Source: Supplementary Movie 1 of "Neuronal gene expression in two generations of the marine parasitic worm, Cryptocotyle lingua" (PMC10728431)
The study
The authors compare two life-cycle stages of a trematode (fluke), the redia, which lives inside a periwinkle snail, and the free-swimming larva, the cercaria. They use transcriptomics, antibody staining, in situ hybridization and behaviour recording to study the nervous system.

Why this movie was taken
It is the recording of the redia stage; another movie shows cercariae. Rediae, mostly small ones without embryos, were dissected from naturally infected snails and placed in artificial seawater, with no label and no stimulus described. The methods give a round agarose arena 10 mm across and 1 mm high, 15 °C, no visible light, infrared illumination (850 nm), and a monochrome camera at 30 frames/s for 5 min after 1 min of acclimatization. They mention one animal per arena, but several are in view here, so the exact set-up is unsure. Videos were grey-level inverted for tracking; whether this file is inverted is not stated. No clock or scale bar is visible in the frames supplied, and playback speed is not stated.

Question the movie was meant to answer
What, if anything, do rediae do when left undisturbed in seawater outside the host?

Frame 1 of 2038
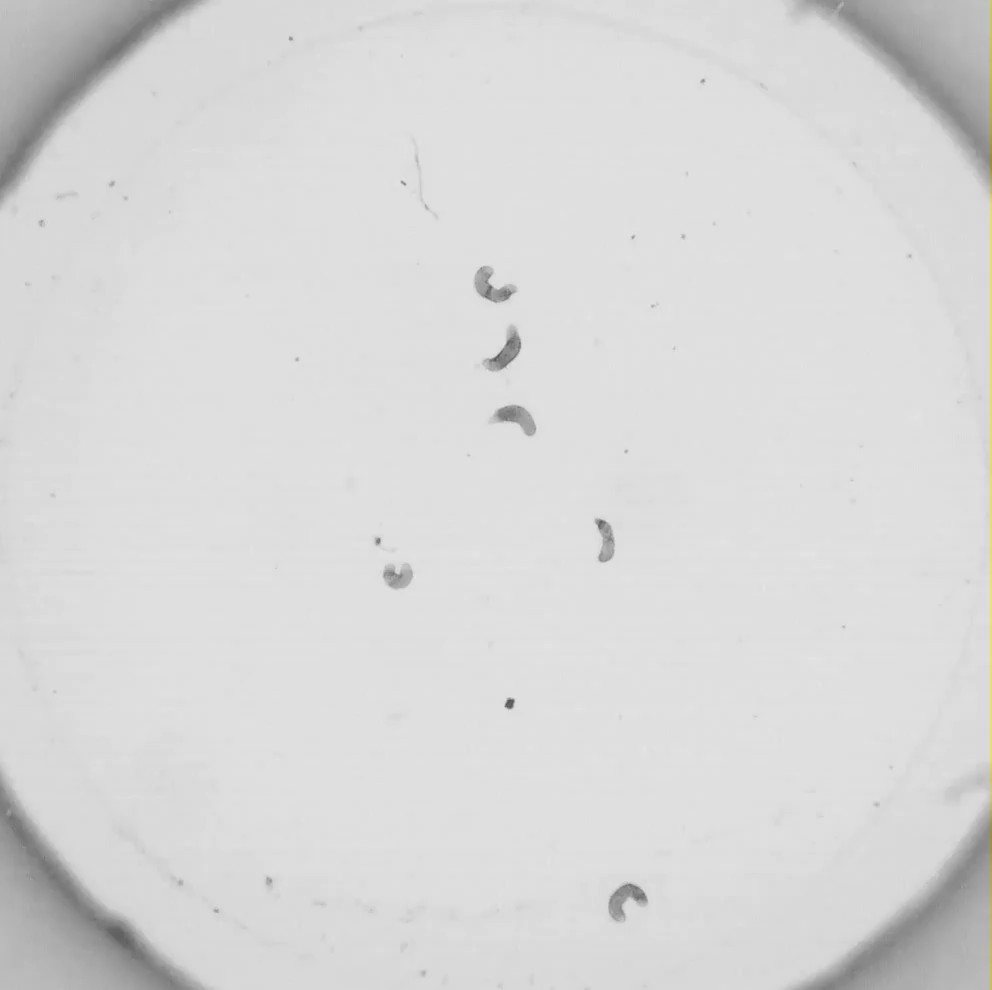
Six rediae of *Cryptocotyle lingua* lie scattered in seawater, removed from the periwinkle tissue they normally occupy. In flukes generally, a redia is a muscular sac: a syncytial tegument over circular and longitudinal muscle, an anterior mouth and pharynx leading to a blind gut, and a body cavity where germinal cells give rise to embryos. It feeds on host tissue and needs only to bend, stretch and probe within it; unlike the cercaria, it has no swimming tail. Nerves coordinate the body wall and pharynx, so the recording asks whether this system generates movement, and any net travel, without host or applied stimulus.

All six animals are curved, from shallow crescents to nearly closed C shapes with the two ends approaching each other. Such bends could come from longitudinal muscle shortened along one side, but a resting curvature would look the same, and one frame cannot separate them. The bodies are intact in outline and unlabelled; their darker internal patches, which absorb or scatter more light, are probably gut contents or dense germinal tissue. Tapered, paler tips on some may be the extended anterior end, though no pharynx is resolved. The animals mostly lie apart, so later changes in shape and position can be judged individually.

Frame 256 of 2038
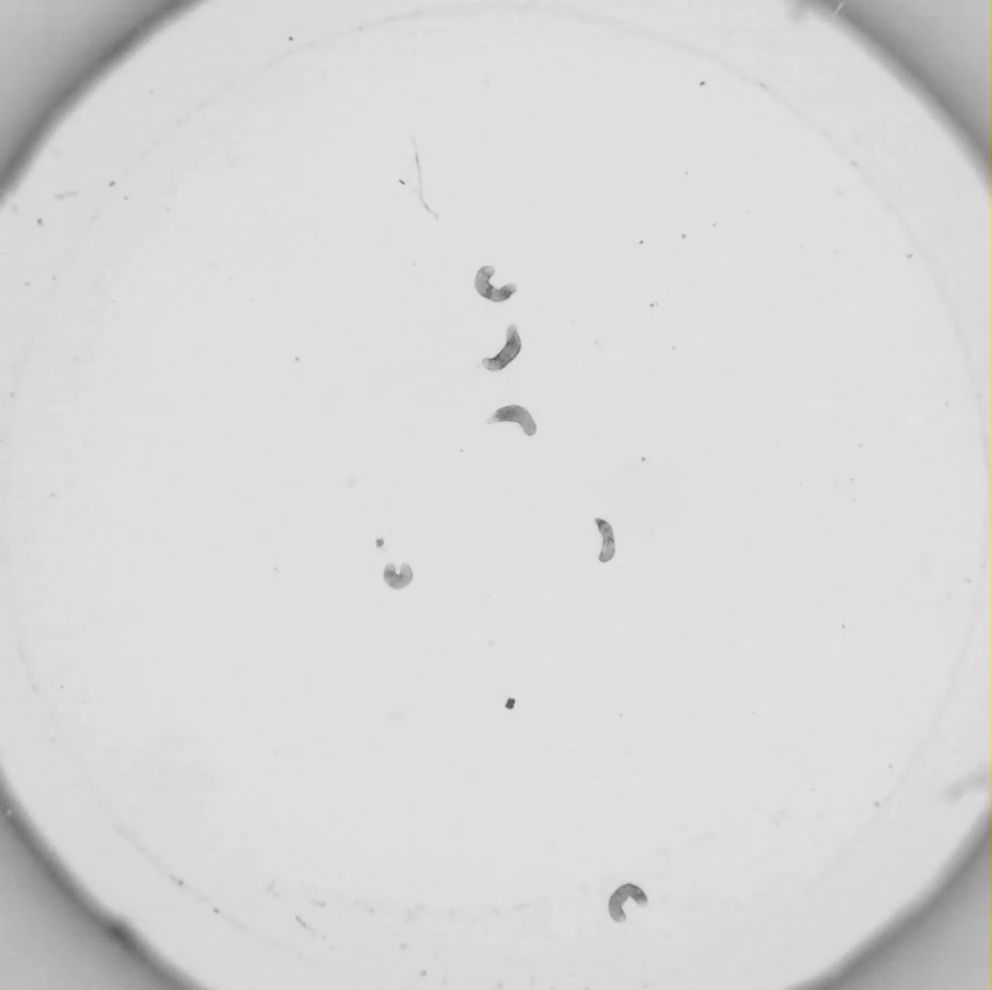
The rediae stay where they are: none of the six travels or turns, and each keeps nearly the same curve it began with. Two show slight, slow posture changes. The third redia from the top reaches out its pale tip, adding about 4% to its end-to-end span, and the uppermost one draws its ends a little closer. Weak body-wall contractions working against the fluid-filled cavity could do both. The tightly curled redia does not close, and the one nearest the centre of the right-hand side keeps its outline throughout.

Near the arena edge a tiny body darts more than a redia's length outward within the first few frames, then hovers, changing outline constantly. A passive speck would not do this, so it is probably a small swimmer, and the seawater supports its movement while the rediae stay put.

Persistent bends suggest a resting shape or sustained muscle tone rather than snapshots of active writhing. Stillness over this short stretch does not show that the muscles or nerves are inactive.

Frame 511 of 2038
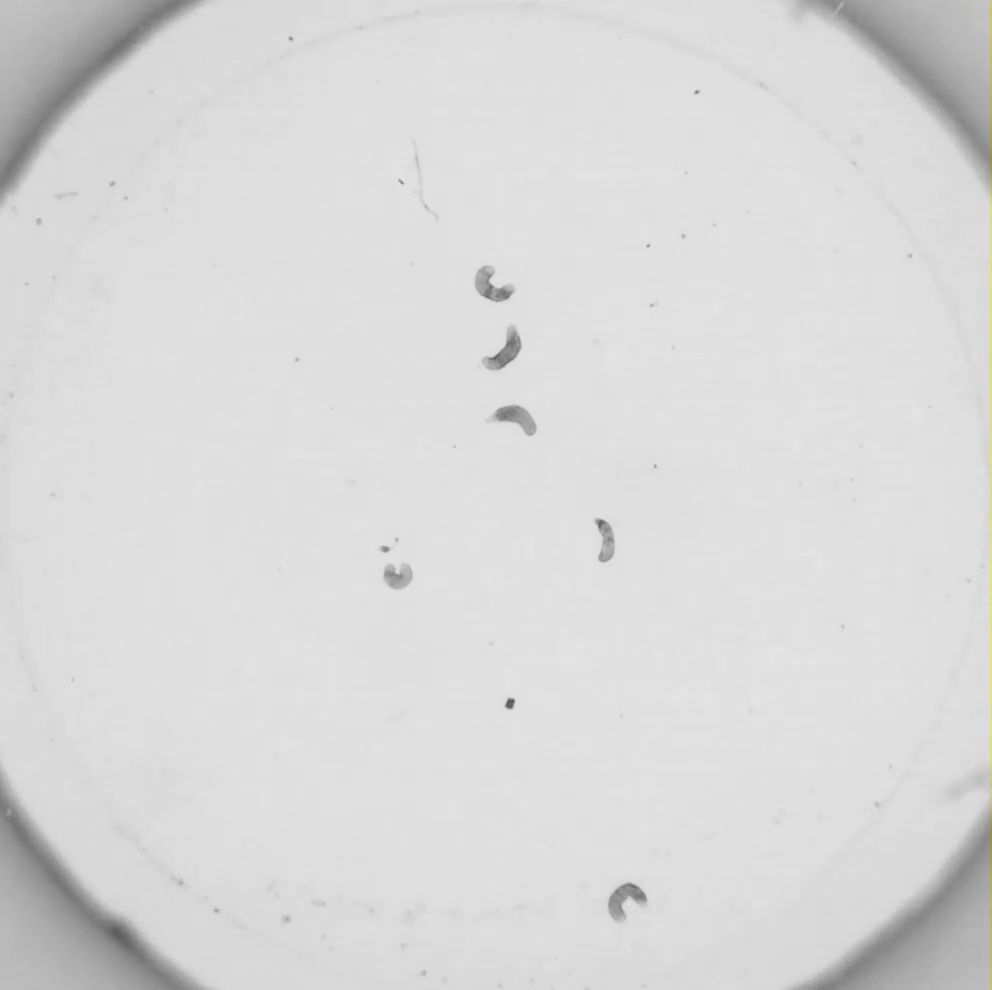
The rediae still make no net movement, but the uppermost one bends slowly: its free pale end draws in, its hollow shrinks by nearly a tenth, and its axis turns by about two degrees. Longitudinal muscle shortening along the inner side would do this. The second redia turns its lower end slightly inward, and the third keeps its extended pale tip. The tightly curled redia and the one nearest the centre of the right-hand side keep their outlines, so the posture changes are not a shift of the whole field.

The dark particle beside the curled redia is an oval body with a thin, curved tail. Early in this interval it turns, swings the tail from the redia's side to the far side and ends slightly closer to the redia, then rests. Free specks meanwhile drift smoothly, so this stop-and-go turning is probably its own. Body size and tail resemble resting cercariae in the companion recording, so it is probably a cercaria carried over with the snail tissue, although its tail looks shorter and thinner. Nothing here suggests pharyngeal suction.

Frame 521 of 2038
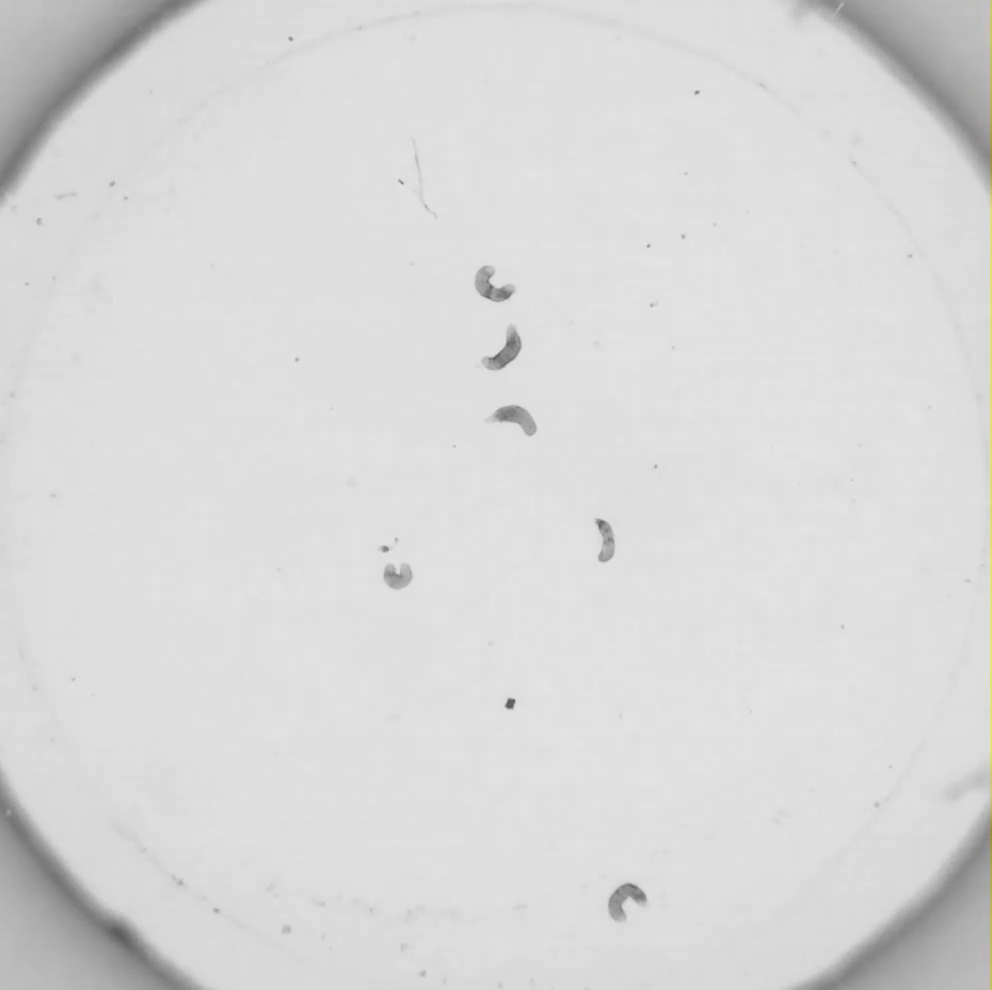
The rediae do nothing visible over these ten frames: all six keep their position, bend and outline, and neither the tightly curled animal nor the uppermost one opens or closes its ends any further. If the file plays at the recorded 30 frames/s, this is about a third of a second, long enough to show a brisk twitch or body flexion but too short to judge slow squeezing of a muscular sac. The body-wall muscles are therefore either relaxed around a curved resting shape or holding steady tone, and this interval cannot tell which.

The tailed body beside the curled redia also rests, with no sign of pharyngeal suction. The tiny swimmer near the arena edge keeps moving and changing outline. Faint texture fades across the empty background while the animals hold still, probably from video compression, so fine internal banding is poor evidence for contraction compared with shifts of the outline.

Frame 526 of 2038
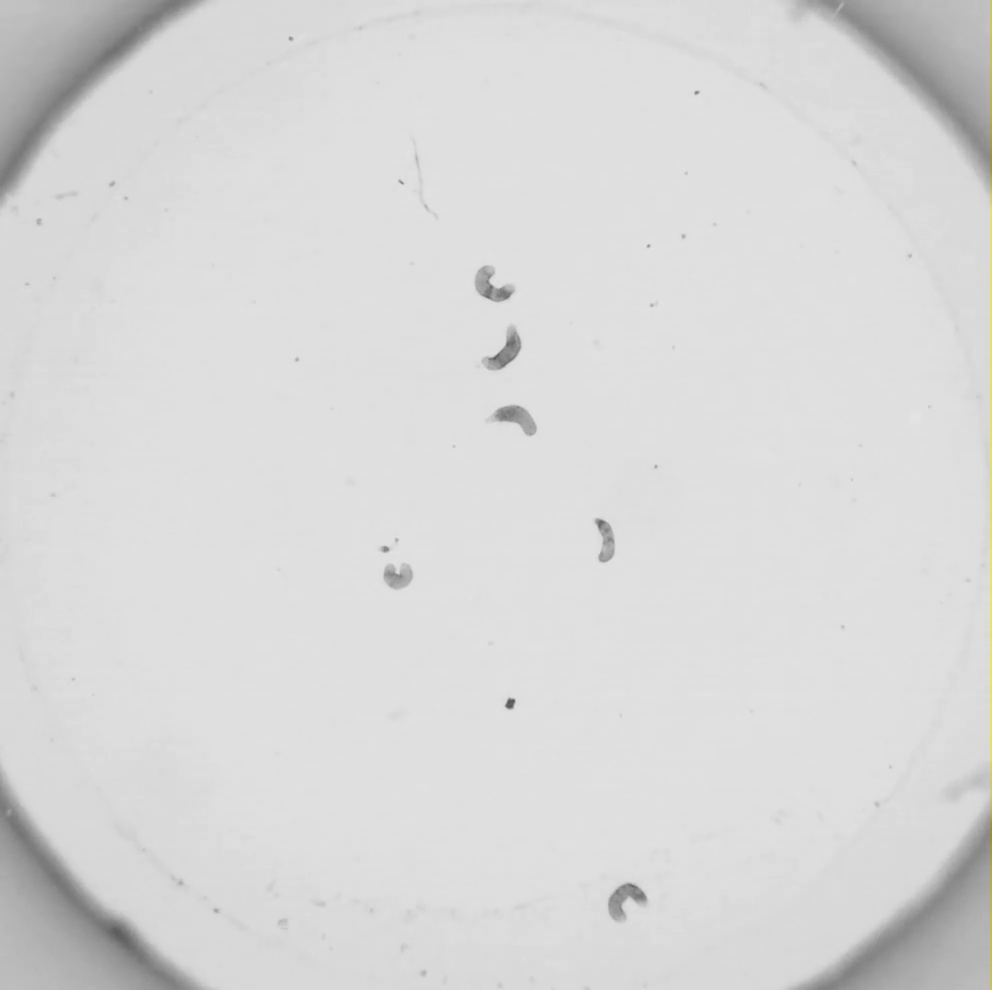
The rediae remain still over these five frames: all six keep their position and bend, and the tightly curled animal holds the same narrow gap between its ends. Its slightly sharper inner edge is no larger than the frame-to-frame flicker, which also alters the empty background, so I do not read it as contraction.

At the recorded 30 frames/s this would be about a sixth of a second, so it adds little beyond showing no twitch in that moment. A slow squeeze of the body wall, driven by circular and longitudinal muscle against the fluid-filled cavity, would probably be invisible over so short a time. Steady muscle tone and a passive resting curve therefore both remain possible, and the stillness says nothing about whether the nerves are active.

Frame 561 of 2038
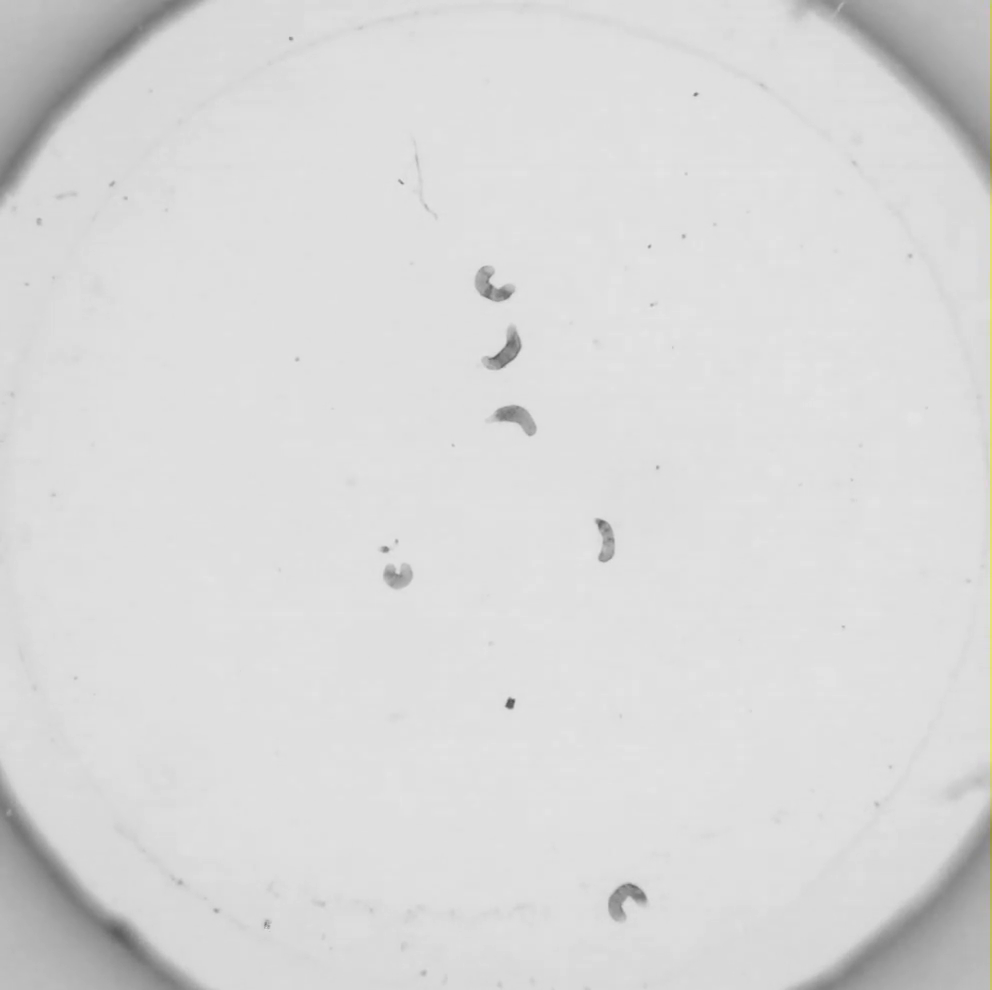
The rediae stay at rest over these 35 frames: all six keep their place, heading and bend, and the tightly curled animal neither opens nor closes the gap between its ends. At the recorded 30 frames/s this would be just over a second, long enough for a single bend or probing stretch of the tip, yet none appears. Small differences along the curled animal's inner edge are no larger than the flicker.

A few free specks creep slightly while the animals do not shift, which fits rediae that have settled on the floor or stick lightly to it. The tailed body beside the curled redia also rests, so no feeding current is evident. The small swimmer near the arena edge moves about a third of a redia's length. The rediae's body walls are either relaxed or holding steady tone. Swallowing by the pharynx or nerve activity without bending would not be resolved here, so the stillness describes posture, not the state of the nervous system.

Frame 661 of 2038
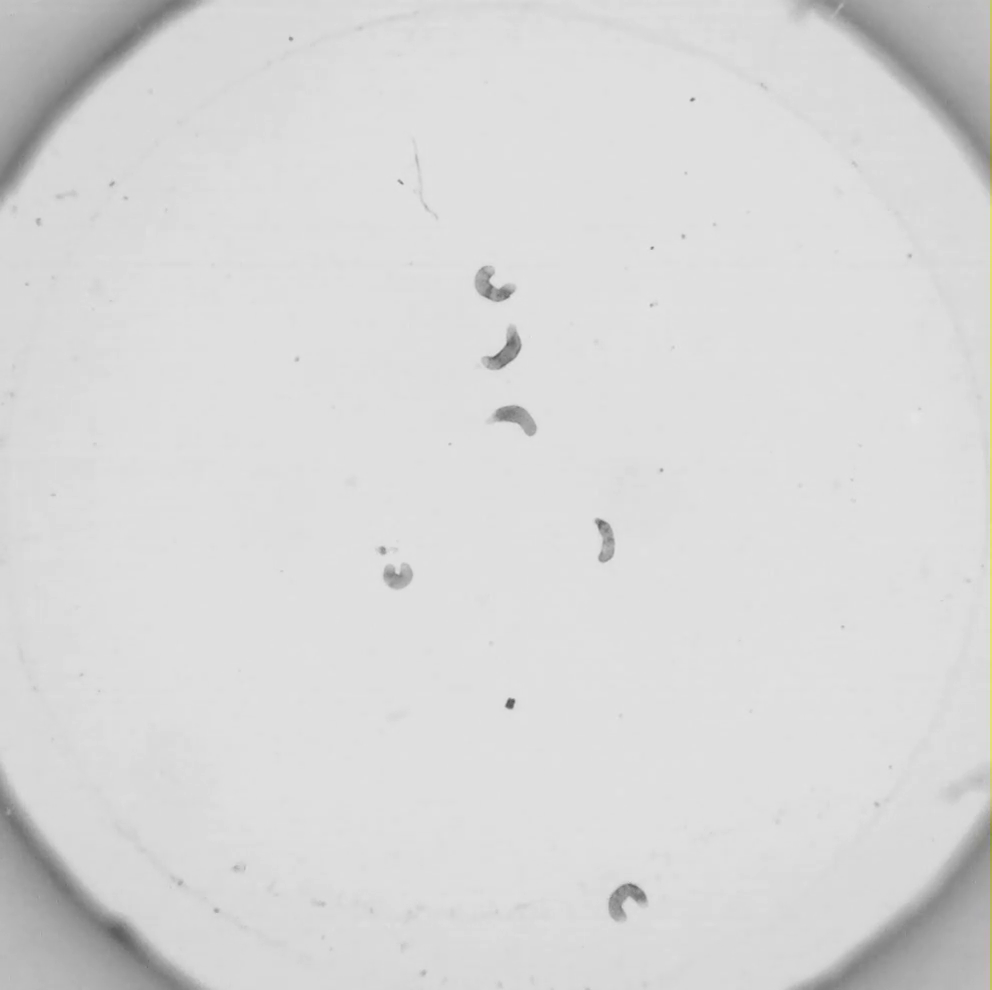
The rediae remain quiescent: all six hold their place and general bend, with no stretch or probing tip. At the recorded 30 frames/s this would be just over three seconds, so a brief flexion would probably have shown. The uppermost animal turns back by about one degree, so the slow bending seen earlier has stopped and may be relaxing. Sustained tone and a passive resting curve still look alike.

The tailed body beside the curled redia stays in place but swings its tail: the thin tail folds in, then points sideways. Tail movement on an almost stationary body fits a sluggish cercaria, and nothing enters the redia's gap.

Near the arena edge, the small swimmer travels about a redia's length inward, hesitating first and then speeding up, while specks around it barely move. It briefly shows two slender parts meeting in a V, as a body with a bent tail would. It is probably a cercaria too, though paler and more slender than those in the companion recording. The tailed larvae therefore move in the same seawater in which the rediae stay still.

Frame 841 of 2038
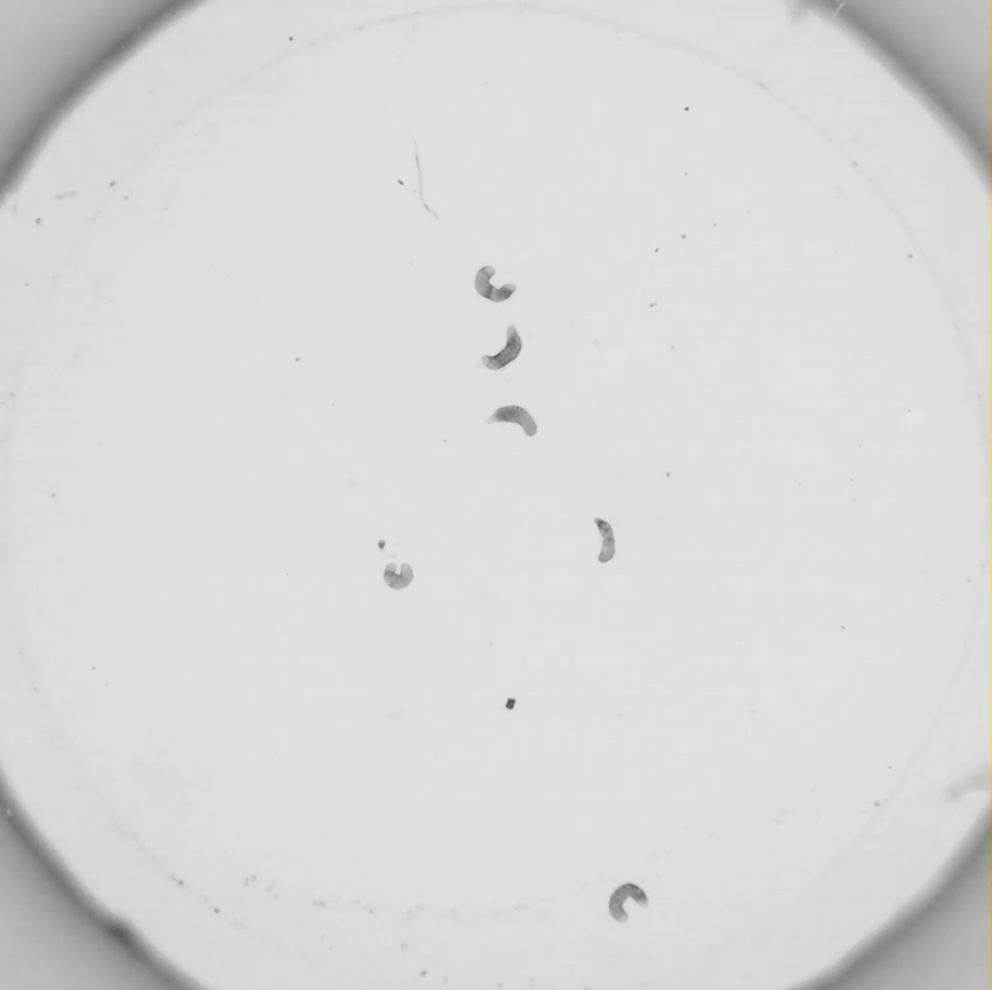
The rediae stay quiescent: all six hold their place and general bend, and none probes or crawls. At the recorded 30 frames/s this would be six seconds, enough to show a twitch or quick bend. Only very slow adjustments appear. The second redia turns its lower end inward by about another degree, and the tightly curled animal's darker arm lengthens marginally without changing the gap. Slow change without rhythm suits gradual shifts in muscle tone, or passive relaxation of the body wall.

The tailed body beside the curled redia turns in a short bout late in this interval: its tail swings round toward the redia while the body moves about a tenth of a redia's length away, then rests. That is the opposite of what pharyngeal suction would do, and the stop-and-go timing fits a sluggish cercaria.

The small swimmer near the arena edge moves outward by less than a redia's length, then turns back and slows, its outline alternating between compact and spread. Neighbouring specks hardly move, so the reversal is probably its own.

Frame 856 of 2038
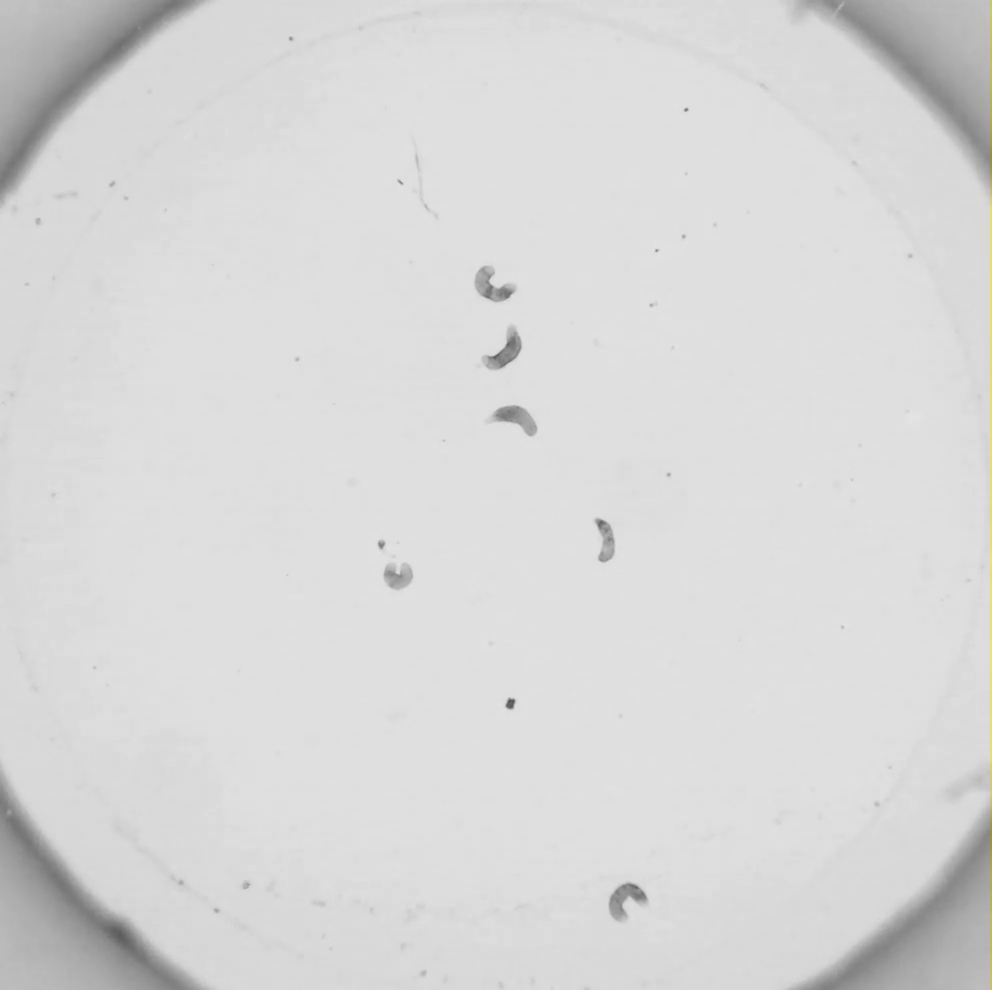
The rediae do nothing visible over these 15 frames: all six keep their place, heading and bend, and neither the tightly curled animal nor the two other strongly bent ones open or close the gap between their ends. At the recorded 30 frames/s this would be half a second, enough to show a brisk twitch of the longitudinal muscles but too short to judge a slow squeeze of the body wall, so a relaxed resting curve and steady tone remain equally possible.

The tailed body beside the curled redia also rests, with its tail still pointing toward the redia, and nothing suggests a current from the redia's pharynx. The small swimmer near the arena edge keeps changing outline but shows little net travel.

